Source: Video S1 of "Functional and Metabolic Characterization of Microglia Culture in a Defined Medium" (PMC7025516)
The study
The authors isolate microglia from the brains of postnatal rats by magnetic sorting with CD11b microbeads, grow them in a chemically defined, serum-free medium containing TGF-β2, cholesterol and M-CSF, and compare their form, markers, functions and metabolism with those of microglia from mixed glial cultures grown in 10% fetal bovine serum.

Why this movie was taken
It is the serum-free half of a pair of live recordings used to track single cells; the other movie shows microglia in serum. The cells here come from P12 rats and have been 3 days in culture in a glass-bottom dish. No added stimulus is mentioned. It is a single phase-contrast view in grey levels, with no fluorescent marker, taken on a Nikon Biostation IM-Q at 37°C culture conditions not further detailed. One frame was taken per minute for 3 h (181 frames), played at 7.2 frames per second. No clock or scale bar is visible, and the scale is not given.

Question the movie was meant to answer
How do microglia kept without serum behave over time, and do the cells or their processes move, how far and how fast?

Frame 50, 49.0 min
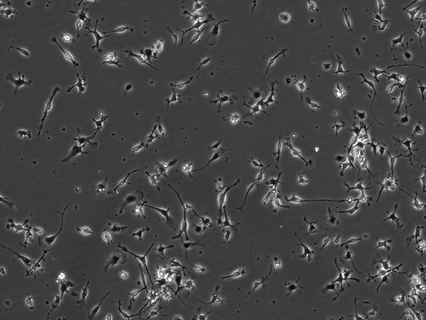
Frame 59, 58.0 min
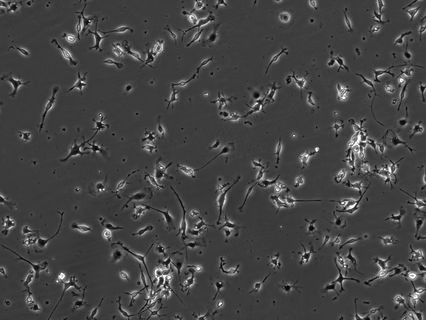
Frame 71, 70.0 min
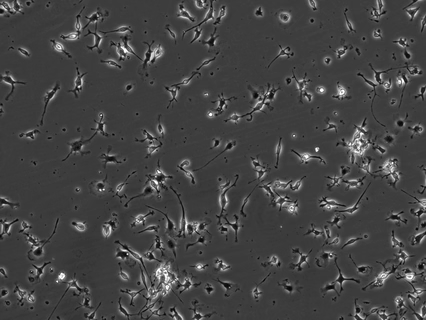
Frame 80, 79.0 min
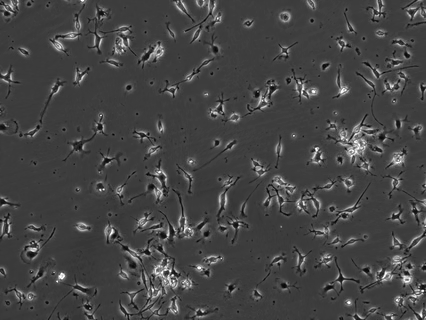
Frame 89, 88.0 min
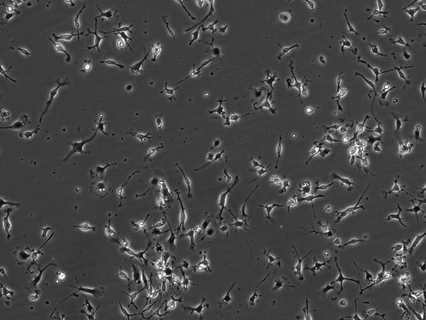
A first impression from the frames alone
A third bright particle may be picked up, carried about two body widths for 40 min and released. Seen: a small haloed bright particle lies still beside this arm tip from 5 to 41 min. By 46-51 it is no longer distinct there, and a small cell with bright spots in its outline occupies the site. A spot-bearing cell is then seen progressively farther up and left (66-82). By 87 a similar haloed particle lies free beside it, about two body widths from the first site. It then shifts slightly back toward the arm tip and stays there from about 102 to 180. Inference: pick-up, carriage and release, inside the cell or stuck to its surface. The notes follow two other particles and miss this one. With the small particle handled at 150-176, it would suggest that transient handling without retention recurs. Identity across 46-87 is not secured.

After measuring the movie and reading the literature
A microglial cell moves debris, then drops it
In one instance, a brain immune cell grown without serum appears to pick up a small bright speck that had settled on the dish, move it about two cell widths over 40 minutes, and leave a similar-looking speck behind.

The evidence is one event. Three other specks were captured in this movie and none had a completed release; the serum movie gave none, but is a poor control. So no recurring behaviour is claimed.

The first reader's sequence is in the pixels. The particle sank from the medium: out-of-focus rings contract onto the site in frames 1-4. It lay beside the arm of the three-armed cell, still to 0.1-0.2 px, until frame 43. This separates it from small round cells in the field, which wander and flicker. At frames 43-44 a small microglial cell touched it; it shifted toward the cell and became one bright spot among several. The cell moved up and left past the arm tip, and at frames 68-76 a round haloed spot rode on its trailing edge. At frames 83-86 a spot separated from the cell, which withdrew, leaving a free particle 19.7 px from the first site. It moved 8 px back to the arm tip by about frame 105 and stayed. No scale is given, so micrometres cannot be stated.

Whether it is one particle is inferred. Several spots compete at frames 50-63 and 77-81, and other path endings cost less than the observed release. The before and after ring profiles are the closest pairing for this particle among 47 other tracks, but 15% of unrelated bright pairs agree equally well, so likeness is consistent with identity and does not prove it. Better support comes from the sequence: one free particle before, one after, no sinking rings before it reappears, and separation from a spot already on the cell. I put identity at about 80%.

How it was held is untested. Phase contrast in one plane cannot separate surface attachment or an unclosed cup from enclosure and expulsion. The edge position and halo favour the former; this is inference. The arm tip seems to touch the carrier at frames 83-86, and the particle ends at that tip, so the neighbour's involvement is possible but not shown.

The source paper tracks whole cells in the live recordings (Figure 5) and scores uptake in fixed cells (Figure 3). Its poor bead uptake and myelin degradation fit the event without reporting it. The nearest paper opened describes aborted phagocytosis in zebrafish microglia, where about 40% of cups fail or release. What is left as new is carriage for about 40 minutes before release, in one cell. A bead assay with an outside-only label would decide the mechanism.

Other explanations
1. Full internalisation, then expulsion: about 20-25% of the total. For: the spot cannot be separated from the cell at f50-63 and f77-81. Against: it sits at the edge, with its halo, when visible; no closed vacuole is seen.
2. Substitution: the first speck was kept and the cell shed another granule or fragment: about 15%. For: other bright spots in the carrier, lower-cost alternative paths, non-specific profile. Against: one in, one out, spot continuous by eye at f68-76 and f81-86.
3. A second speck sank from the medium: under 3%. No rings precede f82-86.
4. A small round living cell: about 5%. Such objects move and flicker; this one was still to 0.1-0.2 px for 38 frames.
5. Drift or focus artefact: drift excluded; some stationary specks change brightness around f80-92, so the small intensity difference before and after should not be read biologically.
6. The three-armed cell took part: its arm tip appears to touch the carrier at f83-86 and the particle then moves 8 px to that tip. Pulling by an unseen process and wandering then sticking are both open.

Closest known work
Nearest opened: PMC9674339 (by keyword). Zebrafish brain microglia make about 10 phagocytic contacts per hour; about 40% are aborted, defined as a cup of 1.5 min or more that fails to close or is released again after some time. Same: microglia hold cargo, then let go. Different: in vivo, apoptotic neurons, held at a cup. Left as possibly new: about 40 min of carriage by a crawling cell and deposit at a new place, in one event. It cites Mazaheri 2014 for the earlier description; not opened.
PMC6935858 (opened by keyword): vomocytosis review; live fungus is expelled, heat-killed yeast and beads are not induced to be expelled in the passages read. Different cargo and mechanism.
PMC3430864 (opened by keyword with no bead match; abstract): non-lytic expulsion of Candida by macrophages.
PMC8527836 (abstract only): microglia pass alpha-synuclein to neighbours through nanotubes; here the cargo is left outside.
PMC4553390 (opened by keyword): engulfed material carried off in zebrafish microglia; no release in the passages.
PMC4768090, PMC8304827, PMC7046190, opened by keyword: nothing matching.

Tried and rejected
Nearest-blob tracking jumped to other spots at f50-63 and f85-92. Darkest-point location of the carrier locked on other cells. The least-cost path did not pick out the release site. The ring profile was tested as a fingerprint and is not specific: 107 of 694 different bright pairs match as well. As repeats: (274,192) is pulled by a cell from f15-16 and lost in a crowd after about f41; (170,167) is drawn in by f15-21 and not seen free again; (294,135) is drawn in by a lamella at f154-157, and a bright dot is at the cell's rear edge at f174-181, still touching. None is a completed release. (123,275) and (201,269) are cells.

